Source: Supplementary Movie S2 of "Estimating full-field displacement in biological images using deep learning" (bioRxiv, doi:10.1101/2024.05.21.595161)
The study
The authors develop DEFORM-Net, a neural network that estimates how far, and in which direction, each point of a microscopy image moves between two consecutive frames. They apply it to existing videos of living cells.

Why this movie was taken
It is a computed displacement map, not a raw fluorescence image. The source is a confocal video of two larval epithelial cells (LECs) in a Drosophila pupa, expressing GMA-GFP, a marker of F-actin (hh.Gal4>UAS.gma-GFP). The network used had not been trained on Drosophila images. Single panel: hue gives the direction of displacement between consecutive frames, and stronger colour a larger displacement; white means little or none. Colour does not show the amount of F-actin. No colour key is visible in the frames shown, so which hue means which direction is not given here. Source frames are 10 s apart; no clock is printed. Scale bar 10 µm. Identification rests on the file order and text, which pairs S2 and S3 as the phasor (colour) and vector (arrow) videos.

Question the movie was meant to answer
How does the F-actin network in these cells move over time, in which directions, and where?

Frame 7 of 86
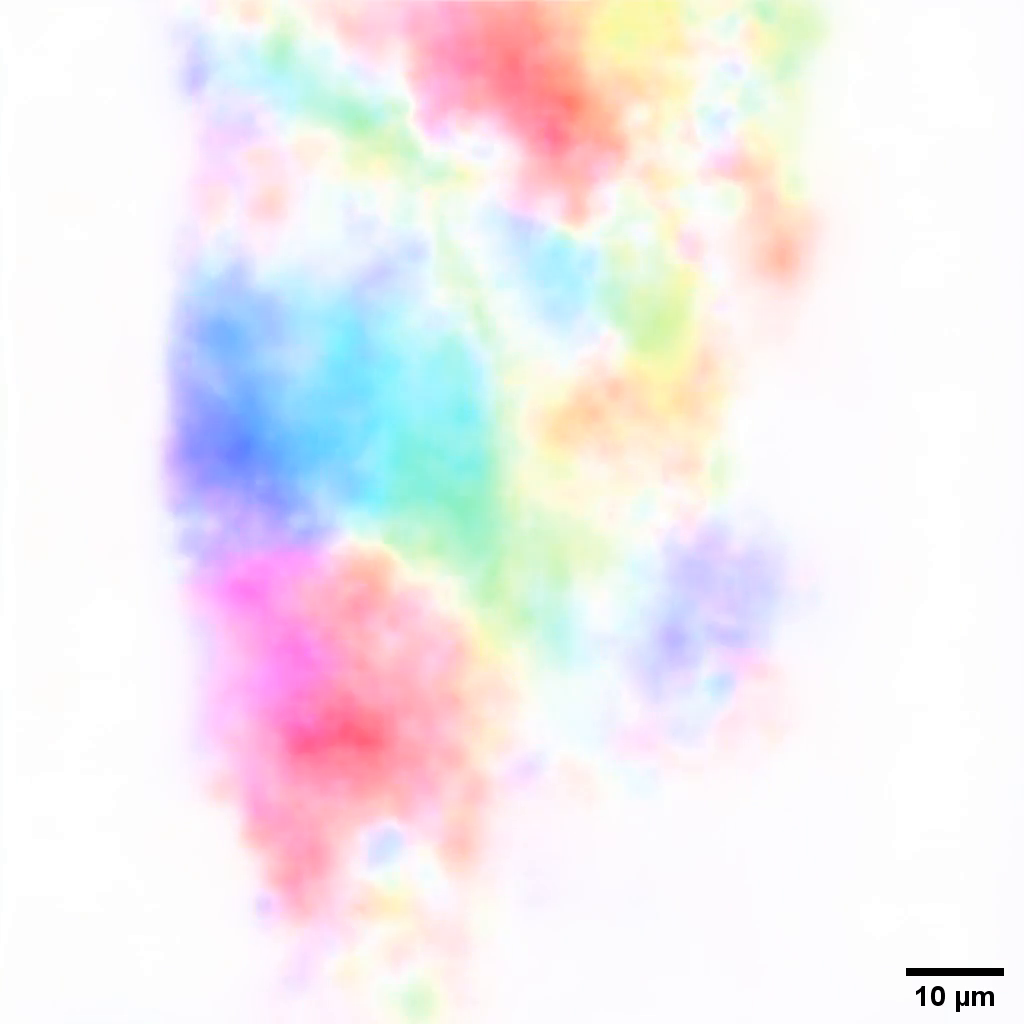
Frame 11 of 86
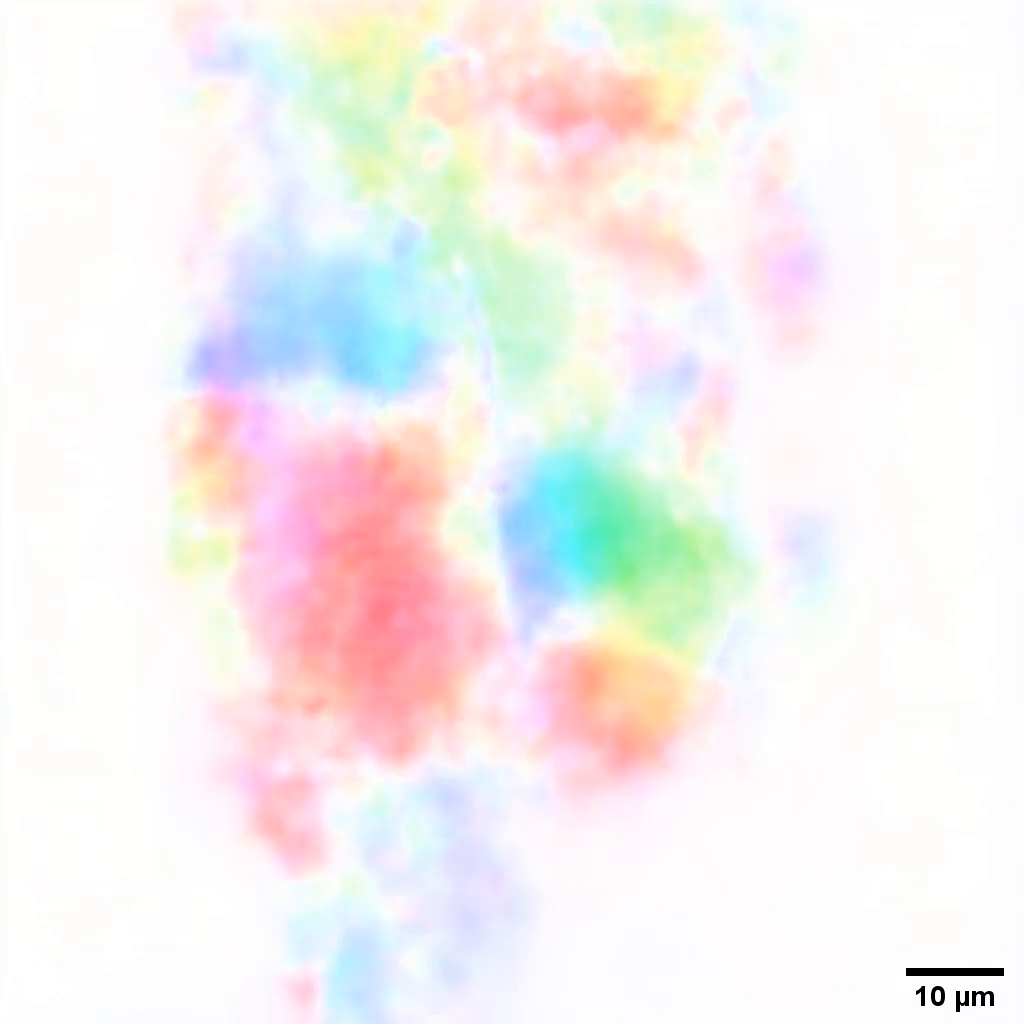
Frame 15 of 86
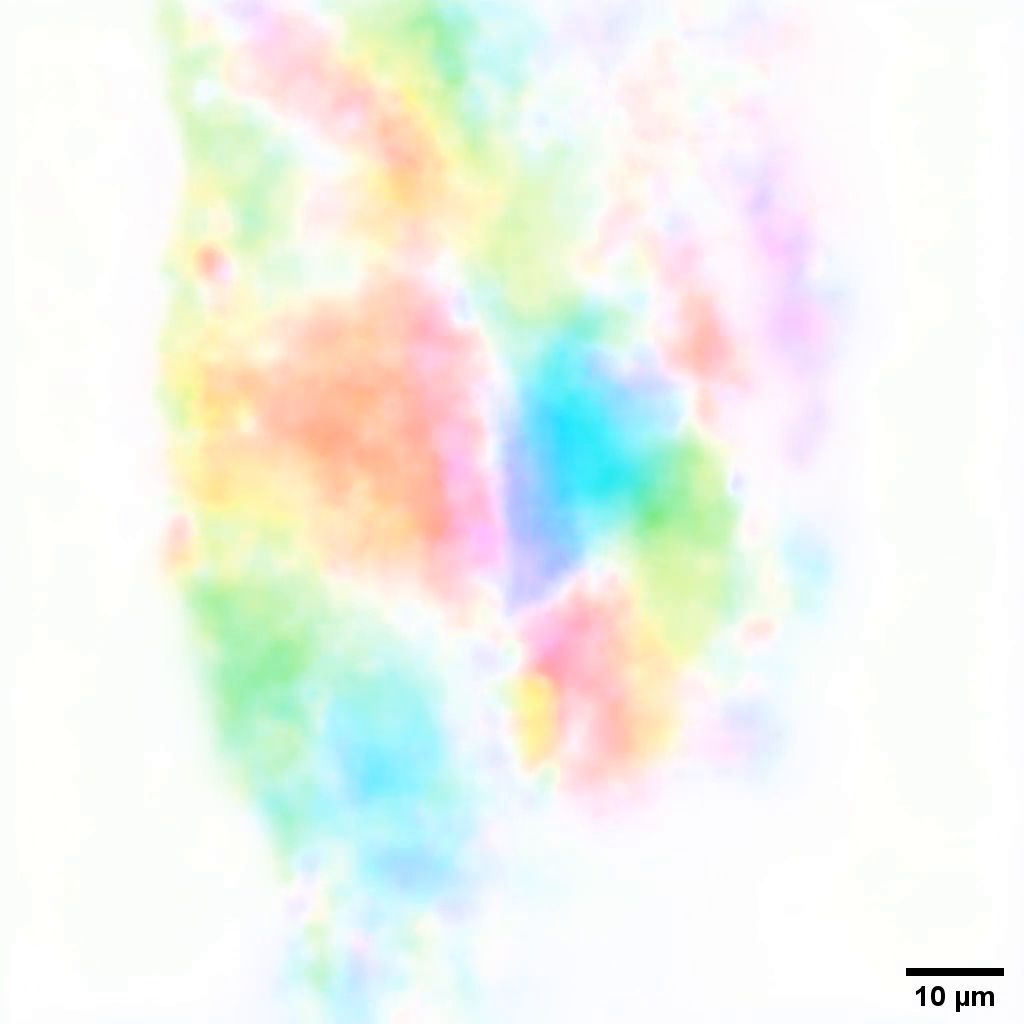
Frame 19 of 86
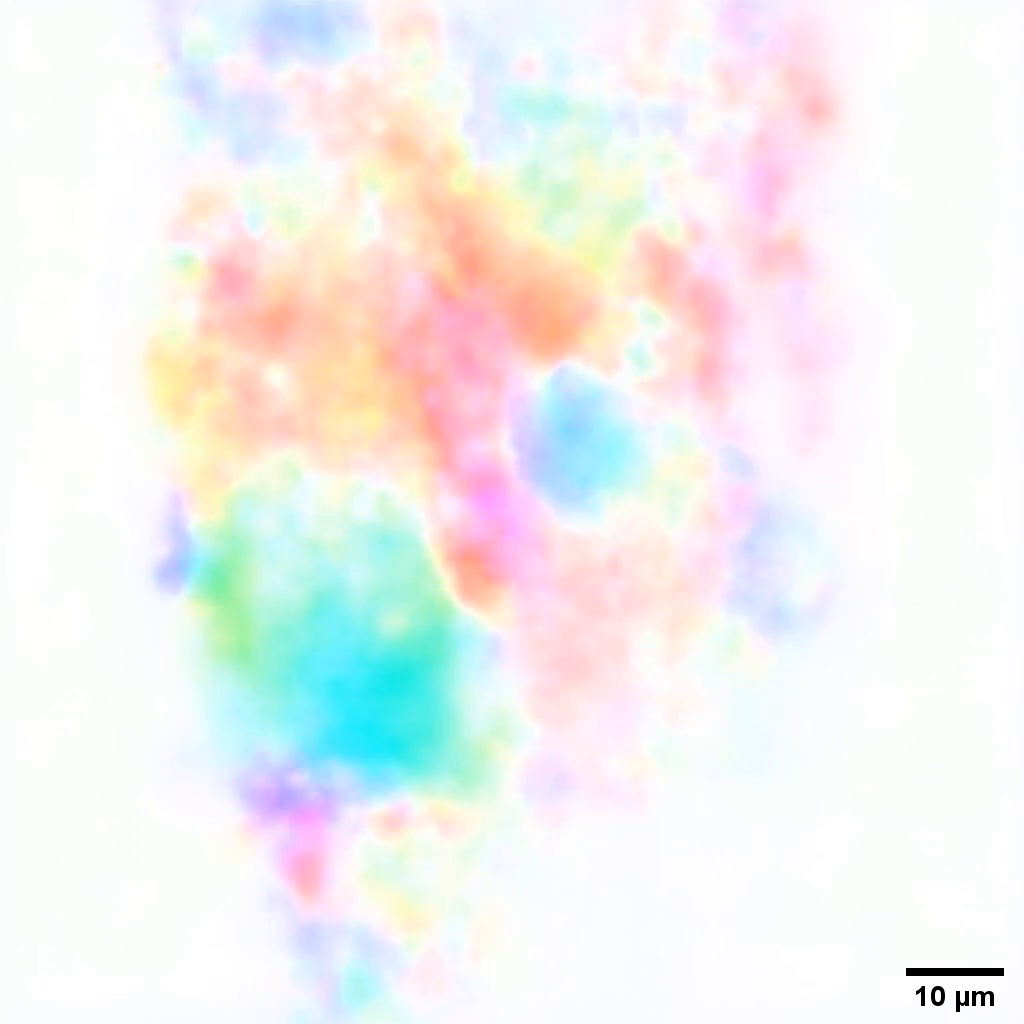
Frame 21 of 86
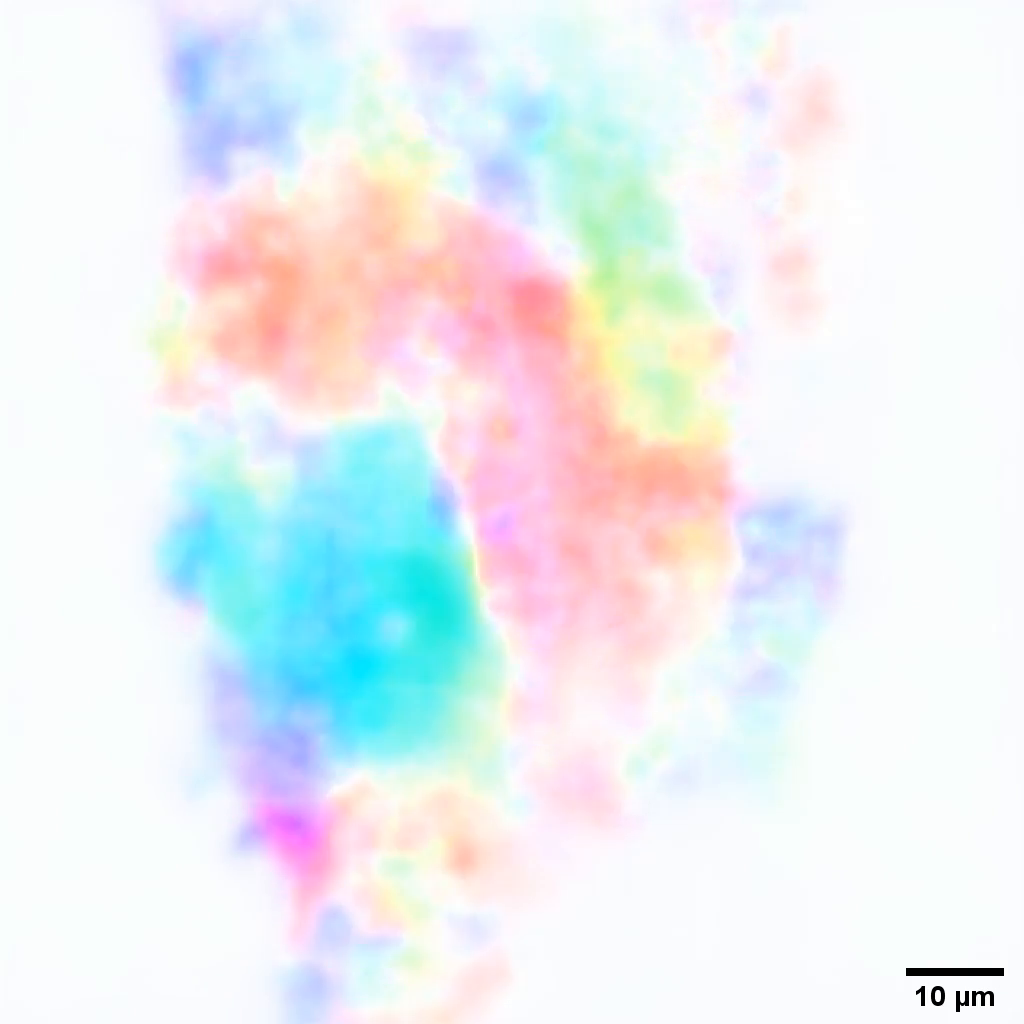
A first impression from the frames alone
Successive contraction fronts slow down while their repeat time stays almost fixed, so fronts crowd closer together. The notes give one speed range, but the movie shows a trend. The last three fronts cross the same ~30 µm of cortex in about 100 s (frames 25-35), 130 s (46-59) and 145 s (64-79), roughly 0.3, 0.24 and 0.2 µm/s. The first, seen only over ~15 µm (frames 7-11), was faster, nearly 0.4 µm/s. A fixed mid-cell level is crossed at about frames 9, 30-31, 52 and 73, so the interval stays near 210 s. When a new lower front appears, the older one is roughly 55 µm away (41-42), then ~42 µm (62), then ~39 µm (81-82). Inference: the pacemaker and the conduction speed are set separately. The cortex may be getting denser, less excitable, less actomyosin-rich or more resistant to flow while the clock is unchanged. Four fronts in one cell make this suggestive only; positions are read to about 2-3 µm.

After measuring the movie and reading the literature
Contraction waves slow while their rhythm barely changes
In one fly larval skin cell, the third and fourth of four tracked contraction waves crossed the middle of the cell about a quarter to a third more slowly than the first two, while the time between waves there changed by only about 8%; the cause is untested.

The causal and general claims cannot be tested here: there is one cell, no myosin or tension data, and no replicate. The pacemaker claim came out against its test, because the interval near the launching end shortened.

What is seen is narrower. Contraction waves of the F-actin network repeatedly cross the left larval epithelial cell from its lower to its upper end. Using the paper's colour wheel, I tracked where downward flow meets upward flow. At the stated 10 s per frame, the four fronts cross mid-cell at 0.325, 0.322, 0.248 and 0.226 µm/s: two faster, then two slower. Two-dimensional fits, which allow for tilted fronts, give 0.332, 0.307, 0.240 and 0.217. The F-actin band itself takes 9.1, 10.0, 13.8 and 16.1 frames to cover 30 µm. A fifth front, tracked only in its lower part, is the slowest of five there.

Some measurements disagree. On the right-hand strip the fourth front runs at 0.312. Between 52 and 66 µm the third is as fast as the first. F-actin peak times are irregular for the first two fronts, and a slant-stack test could not measure them. The first front was not near 0.4 overall, and the wide early spacing of 55 µm was not re-measured.

The mid-cell interval is 21.6, 21.5 and 19.9 frames. Near the lower end it falls from 21.6 to about 19; near the upper end it varies between about 20 and 25. A fixed mid-cell interval with slower fronts requires shorter launch intervals arithmetically, so this neither proves nor excludes waves slowing because they follow sooner.

Steady peak intensity argues against bleaching, and drift of about 3 µm over the movie is too small. Changed path angle does not remove the average slowing. An upper bright spot may brake late fronts, but slowing is present well below it. Upward flow does not fall steadily while downward flow does, so weaker contraction is not established. Ordinary variation remains a serious rival. The neighbouring cell and the S4 myosin cell offer no comparable wave train.

Fig. 6b plots this same cell and its later bands look shallower; the passages read do not comment. Figures 2-5 were not opened. The figure's time bar suggests about 8.4 s per frame, so absolute values carry about 20% uncertainty. The original LEC study reports a stable 180 s period with changing foci and flows. This is most likely an unremarked instance of that. Tracking fronts through the transition in many cells would decide it.

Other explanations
Not mutually exclusive.
1. CHANCE VARIATION between cycles (about 0.4). For: 2 faster vs 2 slower fronts; speed varies within a front and between strips. Against: F5's lower part is the slowest of five.
2. REFRACTORINESS/DISPERSION (about 0.25). For: lower-end intervals shorten as speed falls. Against: they then stay flat while F5 still slows. A fixed mid-cell interval with slower fronts requires shorter lower-end intervals arithmetically, so this is not independent evidence. Untested.
3. OPPOSING UPPER FOCUS (about 0.2). For: late upper-left spot; F4 stalls near y 30 µm. Against: slowing is already present at y 62-76 µm.
4. DENSER CORTEX AHEAD (about 0.15). For: trough intensity ahead rises 29, 31, 33, 35. Against: small and uncalibrated; peak intensity does not rise.
5. LESS CONTRACTILITY (about 0.15). For: downward flow falls. Against: upward peak flow rises to F3.
6. ARTEFACT (about 0.07). Whole-field jolts near frames 33, 36 and 57-59 overlap the upper part of F3 and are mainly sideways. Network error alone is unlikely because F-actin intensity agrees.

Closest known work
NEAREST, opened: PMC7132776 (Pulido Companys 2020), source of the recording. Same: periodic F-actin foci in LECs, median period 180 s that does not lengthen as constriction progresses; foci and flow patterns change at the migration-constriction transition (5 of 7 LECs). LEFT AS NEW: successive front speeds in one cell, falling while the mid-cell period stays within about 8%; not found in the passages read.
PMC8982894 (opened), mouse blastomere waves. Same: period and velocity measured separately. Differs: both stable across cell size; no successive slowing in the passages read.
PMC5783953 (opened), active elastomer model with fly data. Same: travelling actomyosin fronts whose speed depends on front asymmetry and active force. Differs: no repeated slowing on a fixed rhythm in the passages read.
Abstracts only: PMC9206115, PMC5636809, PMC9000090, PMC10659369.

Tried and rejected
The divergence-peak tracker returned too few points and was dropped. A first slant-stack run returned nothing; the repeat was unreliable for F1 and F2. Automated left-edge and junction tracking jumped onto other structures and is not used. Average path tilt, drift and bleaching were rejected as main causes. The second cell was rejected as a replicate because its fronts reverse and alternate.

